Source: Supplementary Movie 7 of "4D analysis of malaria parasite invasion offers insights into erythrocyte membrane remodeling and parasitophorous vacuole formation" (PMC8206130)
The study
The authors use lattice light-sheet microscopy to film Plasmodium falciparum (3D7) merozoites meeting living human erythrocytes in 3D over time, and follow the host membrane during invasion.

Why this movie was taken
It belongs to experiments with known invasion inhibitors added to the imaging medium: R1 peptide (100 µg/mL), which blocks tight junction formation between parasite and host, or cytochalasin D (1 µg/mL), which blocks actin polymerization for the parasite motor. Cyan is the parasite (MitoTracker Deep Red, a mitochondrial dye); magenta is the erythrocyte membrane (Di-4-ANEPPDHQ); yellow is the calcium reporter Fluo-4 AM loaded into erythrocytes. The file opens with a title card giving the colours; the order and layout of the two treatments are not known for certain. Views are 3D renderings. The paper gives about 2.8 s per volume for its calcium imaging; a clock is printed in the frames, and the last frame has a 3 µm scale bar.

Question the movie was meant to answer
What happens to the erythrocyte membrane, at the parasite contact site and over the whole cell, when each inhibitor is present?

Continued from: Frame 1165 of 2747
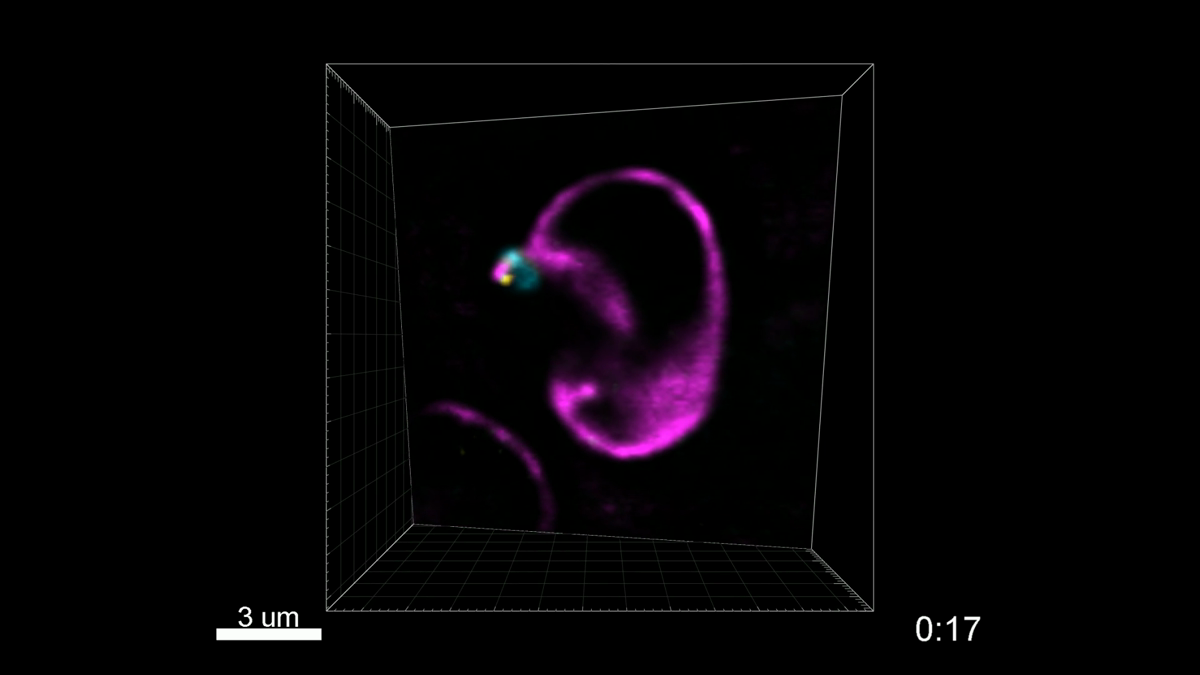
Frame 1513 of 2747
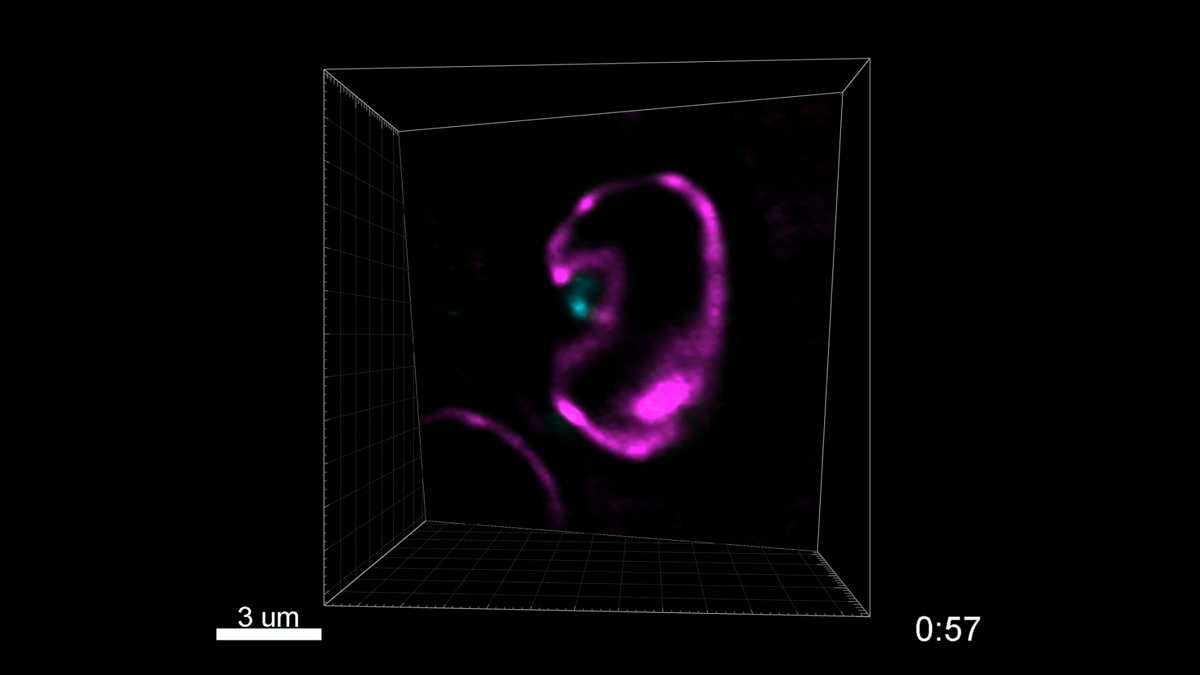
The merozoite now sits in the host's dimple but has not entered, and the membrane peg has gone. Sections at 0:17 show the peg continuing from the rim as a bent finger of host membrane. This supports a true protrusion rather than a detached vesicle stuck to the parasite, and Fluo-4 stays confined to its tip.

The peg and a faint Fluo-4 spot are still present at 0:20. By 0:23 a merozoite, probably the same one, lies at the dimple's mouth and neither is visible in the whole-cell view, so the peg probably retracted or folded flat within about 3 s as the parasite swung inward. From 0:26 the merozoite sits in a deepening hollow, and by 0:34 a knob about 0.5 µm wide stands on the adjacent lip. At 0:57 the pocket is still open to the outside. It probably combines the existing dimple with adhesive wrapping, since the membrane curves around the parasite without closing into a vacuole.

Fluo-4 is barely detectable at the contact by 0:57, and the cytosol remains dark. Membrane beads dot the outline from about 0:34, but none is yet a spike, so crenation is unproven.

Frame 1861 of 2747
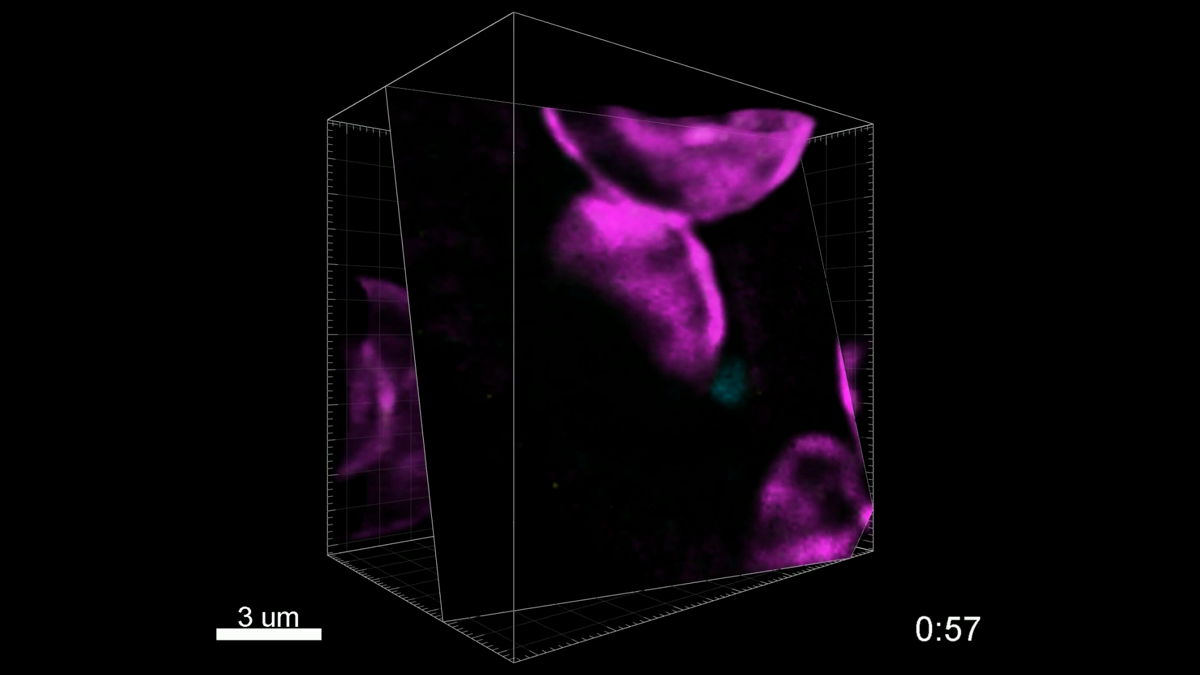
No biological time passes here: the clock holds at 0:57 while sections and rotation show the same moment in depth. The host is touched by a merozoite in its dimple and approached by at least two others near its rim, one apparently abutting the membrane. Only the dimple merozoite has a distinct membrane knob beside it; the membrane next to the rim merozoite stays smooth. Proximity alone therefore does not remodel the host, which probably takes firmer adhesion or apical secretion.

Successive planes keep the dimple merozoite in an open pocket, and the face-on view shows a compact knob with no long extension. The earlier peg has therefore shortened to this knob or lies folded against the surface.

Seen face-on, the host's outline is rounded, with bright spots but no spikes, so the beads seen in section are at most an early sign of crenation. Its cytosol shows no Fluo-4 rise. At this moment the response is confined to one contact, without entry.

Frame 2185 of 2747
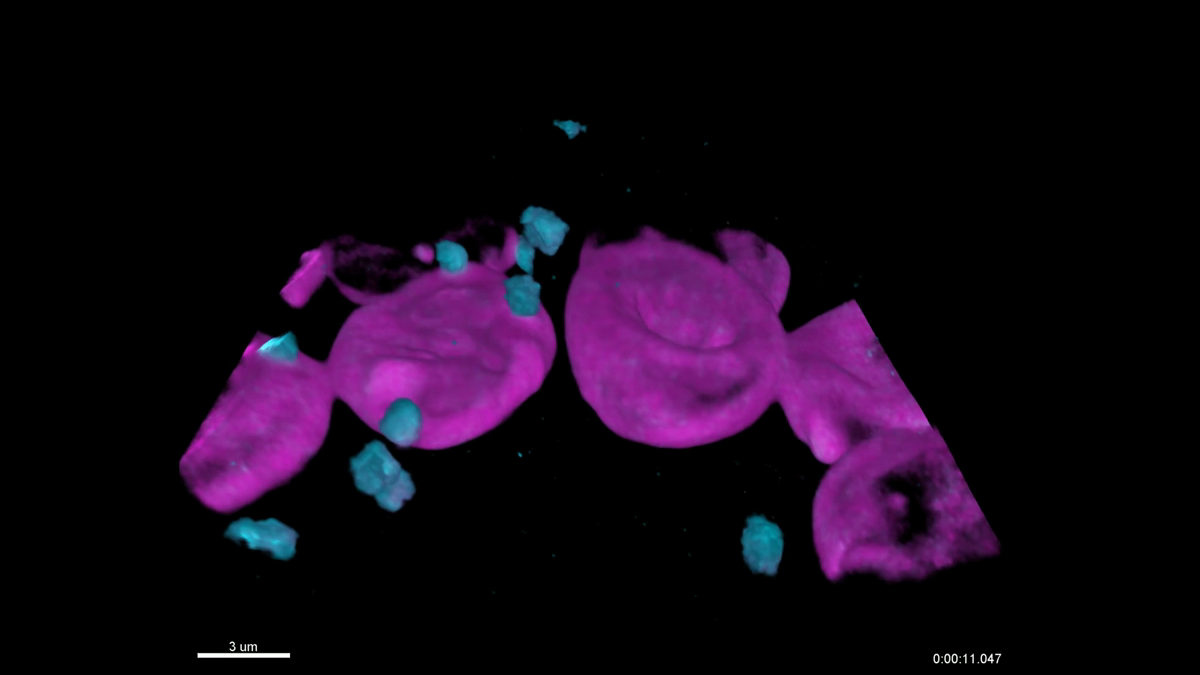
The second host crenates without being entered, repeating the first sequence in another cell. It is rounded at 0:57, lobed by 1:13, has broad, pointed projections by 1:18, and by 1:27 is a smaller cell ringed with short, regular spikes that persist to 2:09. This begins about a minute after first contact and after the Fluo-4 spot at the peg. Its touching neighbours stay smooth, arguing against a bath or light effect and favouring a signal delivered to one cell. Secreted parasite material that expands the outer membrane leaflet or causes ion loss is plausible. Fluo-4 shows no broad rise as the spikes form, and merozoites remain outside in the sections at 2:08 to 2:09, with no vacuole visible.

A card then names cytochalasin D and membrane protrusions, so the two examples before it belong under the R1 heading. At 1 s, merozoites form a short chain beside one erythrocyte and a pair between two others; by 7 s several swarm over one host, and by 11 s they are scattered. Such rapid redistribution probably reflects recent egress and drift. That host's rounded bump preceded the merozoite now beside it, so it was not raised by that contact. Neither central erythrocyte is crenated yet.

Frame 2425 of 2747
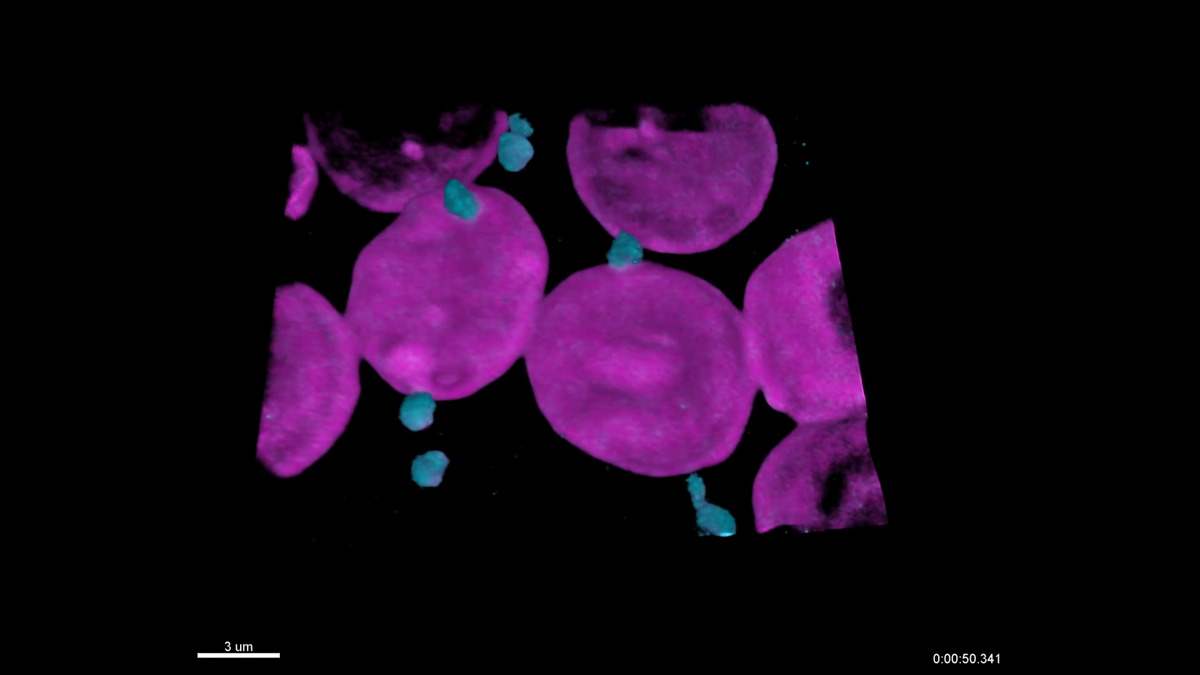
Under cytochalasin D the merozoites settle into a few contacts without visible entry, and one host gives a brief, local calcium-reporter signal. At 0:17 a merozoite lies between the two central erythrocytes, and Fluo-4 marks a patch on the host side of its contact with the dimpled cell. The patch is absent at 0:16 and gone within about 2 s, although the parasite still touches the host. Such a pulse therefore needs no actin-driven entry. Apical secretion onto the membrane could open a transient calcium path, but a local concentration of dye would look similar.

Adhesion also persists: on the neighbouring host, one merozoite stays at the upper edge and another beside the rounded bump, which changes little, while several unattached ones leave. Between 0:44 and 0:50 the same merozoite, briefly half hidden, moves round the dimpled host's rim as the cells shift, ending between that host and another neighbour, while the central cells come to touch. It is probably carried by its hold on the dimpled cell rather than gliding, since its motor is blocked. Neither central host shows a new tether or crenation yet, and neither was strongly deformed. In other work cytochalasin D likewise suppresses strong deformation (PMC4344246).

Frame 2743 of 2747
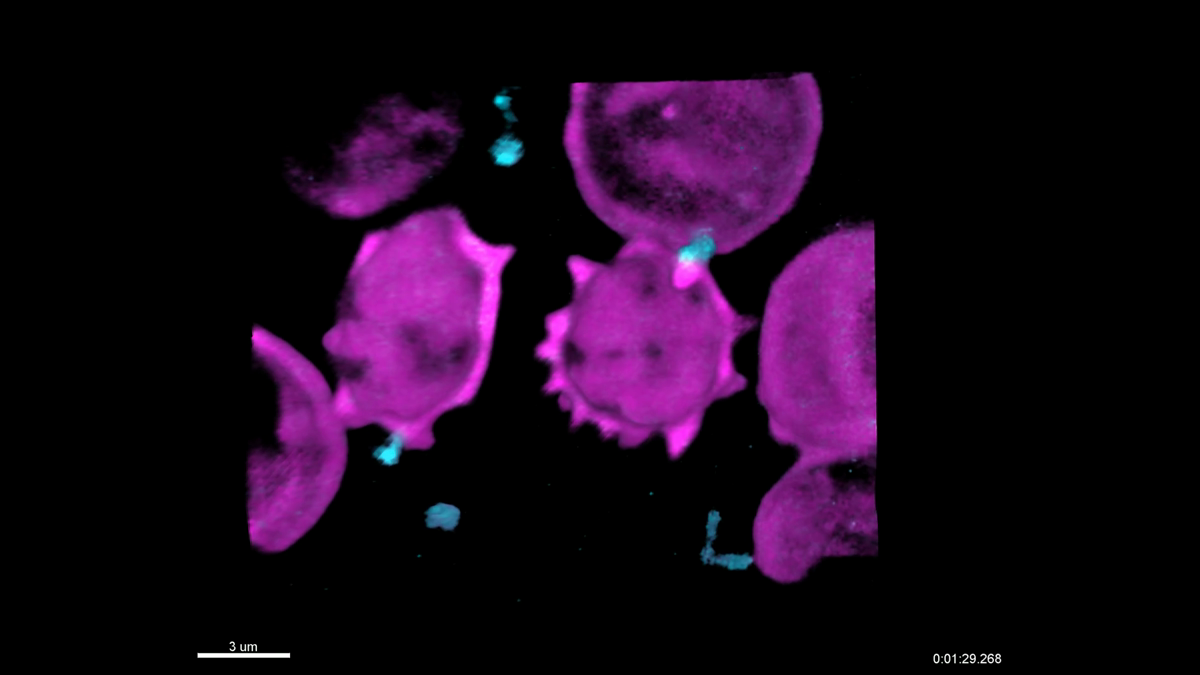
Under cytochalasin D both central erythrocytes crenate almost together, without a visible entry. They are nearly smooth at 1:00, scalloped by 1:02 to 1:04 and spiked by about 1:08. The dimpled host rounds from nearly 8 µm to a body of about 6 µm, with spikes up to about 1 µm. Neither crenation nor the signal behind it therefore needs the parasite's actin motor, as reported elsewhere (PMC4344246). For the dimpled host, crenation follows the Fluo-4 patch by about 45 s.

That signal is probably apical secretion aimed at one cell: the merozoite touches the dimpled host and its upper neighbour, yet only the dimpled host crenates. As the view cuts into this cell, from about 1:16 a membrane finger about 1 µm long runs from beneath the merozoite toward the cell interior, and it persists to the end while the parasite stays outside. It is probably an inward protrusion, perhaps membrane or rhoptry lipid that would have lined the vacuole; its start is undated, since the uncut surface hid it. Signals overlap at its neck, so Fluo-4 there is uncertain.

The other host keeps a merozoite at its lower edge, and the cut through its bump exposes a bright body of overlapping signals beside that parasite at 1:12 to 1:16. A tapered link to a neighbour lets go by 1:24, probably an adhesion strained by the shape change.

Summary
Merozoites normally adhere, secrete apical contents, build an AMA1-RON2 junction and drive themselves in with an actin motor. Here the early steps acted on the host, but no completed entry was visible.

In the first sequence (R1), a schizont released merozoites between 15 and 18 s. Small Fluo-4 spots marked contacts on two hosts at 35 s, and one of these hosts crenated between 1:10 and 1:25. By 2:07 it had a membrane tether, which spanned about 3.5 µm by 2:13, then bent, curled and swung. The second host kept thick knobs beside its merozoites, with intermittent local Fluo-4 and no crenation.

In the second (Example 2, under the R1 heading), a merozoite touched the host by 0:08. At 0:14 a membrane peg and a Fluo-4 spot appeared together; the peg was gone by 0:23. The parasite then rested in an open pocket, and the host crenated from about 1:13.

In the third (cytochalasin D), a Fluo-4 patch appeared at one contact at 0:17 for about 2 s. Both central hosts crenated between 1:02 and 1:08. A section of one then showed a 1 µm membrane finger running inward from beneath its external merozoite.

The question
The movie answers partly. At contact sites in R1, host membrane forms knobs, pegs and tethers that run outward past the blocked parasite (frames 433-745, 1165). In cytochalasin D, the clear protrusion probably points into the host (frame 2743). This fits a junction, present in one case and absent in the other, that decides whether the drawn or secreted membrane goes inward or outward, but it rests on one inward example. Across the whole cell, the erythrocyte can still crenate under either inhibitor (frames 295, 2185, 2743), although the second host in the first sequence did not. Neither response therefore needs completed entry, and live imaging elsewhere also finds crenation with R1 and with cytochalasin D (PMC4344246).

There is no uninhibited control in this movie, and few cells are shown, so it cannot say whether inhibition makes protrusions commoner. Some membrane spots also preceded contact (frame 817).

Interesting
1. Crenation is selective. In frame 2743 one merozoite touches two erythrocytes, but only one is spiked, and that is the one carrying the inward finger. This could mean that apical secretion reaches only the cell the parasite faces. I am moderately sure of the difference, less of its cause, since another unseen contact is possible. A fluorescent rhoptry cargo, or parasites unable to discharge rhoptries (such as RASP2 knockdown), would test it.

2. The R1 tether curls and swings within seconds and has no parasite at its tip. It may be a lipid tube lacking spectrin support. I am fairly sure of its flexibility, unsure of its composition. Spectrin and band 3 labels, with optical-tweezer pulling, would test it.

3. A brief local Fluo-4 signal precedes crenation by about 40 to 60 s on three of the four crenating hosts, with no broad rise when the spikes form. It may mark apical discharge, with crenation as a delayed result; in other work a punctate signal likewise preceded crenation in R1 (PMC4344246). But it is not sufficient, because the first sequence's uncrenated host flashed repeatedly, and it was not seen on one cytochalasin D host. Confidence is moderate for the order and low for cause, because dye may pool in protrusions and weak signals could be missed. Ratiometric imaging with an inert cytosolic dye, a rhoptry reporter and BAPTA-loaded erythrocytes would test this.

